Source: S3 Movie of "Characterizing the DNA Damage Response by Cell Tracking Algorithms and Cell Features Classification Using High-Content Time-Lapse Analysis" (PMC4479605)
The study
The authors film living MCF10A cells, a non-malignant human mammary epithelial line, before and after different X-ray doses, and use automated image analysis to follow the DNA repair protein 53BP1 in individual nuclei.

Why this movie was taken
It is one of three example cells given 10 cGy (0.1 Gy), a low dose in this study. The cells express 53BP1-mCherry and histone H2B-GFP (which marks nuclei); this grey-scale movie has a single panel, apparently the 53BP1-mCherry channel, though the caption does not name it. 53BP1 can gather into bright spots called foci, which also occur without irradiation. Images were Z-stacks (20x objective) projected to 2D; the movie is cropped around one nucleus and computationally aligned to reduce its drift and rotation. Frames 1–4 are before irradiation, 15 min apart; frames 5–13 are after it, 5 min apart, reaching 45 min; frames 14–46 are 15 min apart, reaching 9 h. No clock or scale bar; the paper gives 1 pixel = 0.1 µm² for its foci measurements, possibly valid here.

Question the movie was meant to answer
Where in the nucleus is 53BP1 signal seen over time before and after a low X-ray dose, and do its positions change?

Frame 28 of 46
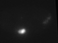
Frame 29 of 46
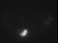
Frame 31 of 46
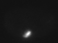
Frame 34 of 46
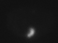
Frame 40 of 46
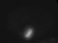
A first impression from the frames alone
The persistent site repeatedly folds, opens, recloses and finally forks. Seen: a bent chain of lobes (29), a rod (30–31), a crescent and an elbow (34–35), a thick rod (38–43), then an inward extension with a two-armed end (44–46). Summed signal changes less than the peak. Inference: linked chromatin subdomains changing arrangement, several clustered breaks, or a deformable 53BP1 compartment. A simple liquid droplet should relax to a round shape, yet this site stays irregular for hours, which favours a chromatin scaffold. Shape-changing amorphous foci are already known from other cells.

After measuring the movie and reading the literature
A repair spot keeps changing shape for hours
In films of one low-dose-irradiated human breast cell, the outline of a large cluster of the repair protein 53BP1 that had been roughly round for about three hours lengthened, bent, straightened and ended with two short arms; irregular 53BP1 sites that change shape are already known in other cells, and flat images cannot fully exclude a curved body turning.

What cannot be decided comes first. The film holds only maximum projections and no chromatin channel, so whether the body deforms or turns, and what holds it together, is untested. This is one site in one cell.

The outline change is real. The lower 53BP1 site in this 0.1 Gy cell was compact for about three hours (frames 14-26, aspect ratio 1.0-1.4). From frame 27, about 4 h after irradiation, it becomes a short bent body, and its moment length grows from about 5 to 12-14 pixels while its width stays near 4-5. It is bent at 29, nearly straight at 31, bent at 32 and most at 35, straight at 42-43 and bent again at 44-46, well above noise. In 17 of 19 frames the bend is to one side. Two arms appear only in the last frame. Small spots have sigma 1.0-1.4 pixels, so rod and crescent are resolved, the fork barely. Two corrections: 'recloses' is straightening, and summed signal is not constant but rises about a quarter from 28 to 46 while the peak halves.

Real rearrangement is favoured, not proven. A jump of 40% in length at 43-44, a new branch and added signal suit it. Against it, the nuclear outline shrinks and rounds over the same hours, and site length follows that trend (rho -0.74). Step changes show no such link (rho -0.05 for length, -0.18 for bend), yet the authors say nuclei roll, and a rocking crescent would also bend to one side. In-plane rotation fits single steps, not the series. Straight borders and an undistorted nucleus argue against a registration warp.

Of five other movies opened, two show something similar by eye: S2, where a site goes from hook to compact body, V and thin chain, and S6, with elongated clusters. S1 and S4 do not clearly, and late S8 foci stay compact, though near clipping.

Against a fast droplet, slow non-spherical 53BP1 fusion was reported in 2023 (PMC10620078); at that speed such a body should round in about 20 minutes (inference). Continued recruitment could still prevent it.

The source paper explains foci by clustering in repair domains; its image of this cell is a time projection that hides shape, and its plots count class, intensity and displacement. Shape-changing amorphous 53BP1 foci were described in RPE1 cells in 2025 (PMC12461648). What remains is a longer example of known behaviour, mechanism undecided.

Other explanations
1. Rigid curved body turning in depth, or nucleus rolling, about 22%. For: same-side bends in 17 of 19 frames alternating with a straight rod suit a rocking crescent; nuclei 'move and roll'; the nuclear outline rounds and shrinks as the site lengthens (rho -0.74); in-plane rigid motion fits single steps (42 to 43 r=0.99, 35 to 42 r=0.975). Against: no step-to-step link with nuclear area, a 40% length jump at 43-44, a new branch, distant shapes match poorly (43 to 45 r=0.89, 29 to 45 r=0.77). Not decisive without z.
2. Neighbouring foci joining in projection, about 35%, overlapping the main explanation. For: sum up about 50% from 26 to 46; small satellite spots by the site; clustering is the paper's own account. Against: no separate focus seen arriving at 43-45; step changes in length and signal are not significantly linked (rho 0.21, computed between frames 28 and 46).
3. Simple fast liquid droplet, about 5%. For: near-round for about 3 h. Against: 4.5 h of irregular outline.
4. Registration, focus or display artefact, about 5%. The paper calls its registration elastic, but black borders are straight and the nuclear outline is not bent like the site; blur may broaden 38-43 but does not make a crescent.

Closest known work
PMC12461648 (opened), nearest: live RPE1 53BP1-EGFP; some foci amorphous, irregular, dynamically changing shape, with subcompartments by FRAP, also in light-sheet films up to 24 h after aphidicolin. Same: shape-changing irregular focus. Differs: no X-rays, detail over minutes, foci 0.34-1.33 µm². Left as new: only a longer example, one site followed for 4.5 h through bend, straighten and branch after 0.1 Gy.
PMC10620078 (opened at passages): 53BP1-GFP fusions slow, mostly non-spherical. Same: argues against a simple droplet. Differs: enzyme-induced breaks, about 1 h filming.
PMC5855741 (opened at passages): merging and about 5% splitting of foci in U2OS over 75 min, single plane. Counts, not shapes.
PMC5240115, PMC6321197 (not opened, search openings only): nanostructured 53BP1 foci.
PMC4479605 (source, opened): clustering in repair domains.

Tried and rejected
Saturation or rescaling: rejected. Blur as the cause of the rod: rejected. In-plane rotation alone: fits some steps, not the series. Constant summed signal: rejected, it rises. Nuclear reshaping as cause: slow trends agree with it (rho -0.74), step changes do not (rho -0.05 and -0.18); left open. Lengthening by stepwise recruitment: no significant link (rho 0.21, p 0.41). Lobe identity: not testable. S2 automatic tracking jitters by a few pixels even when repeated, so S2 rests mainly on the images. First deconvolution script failed and was rerun.

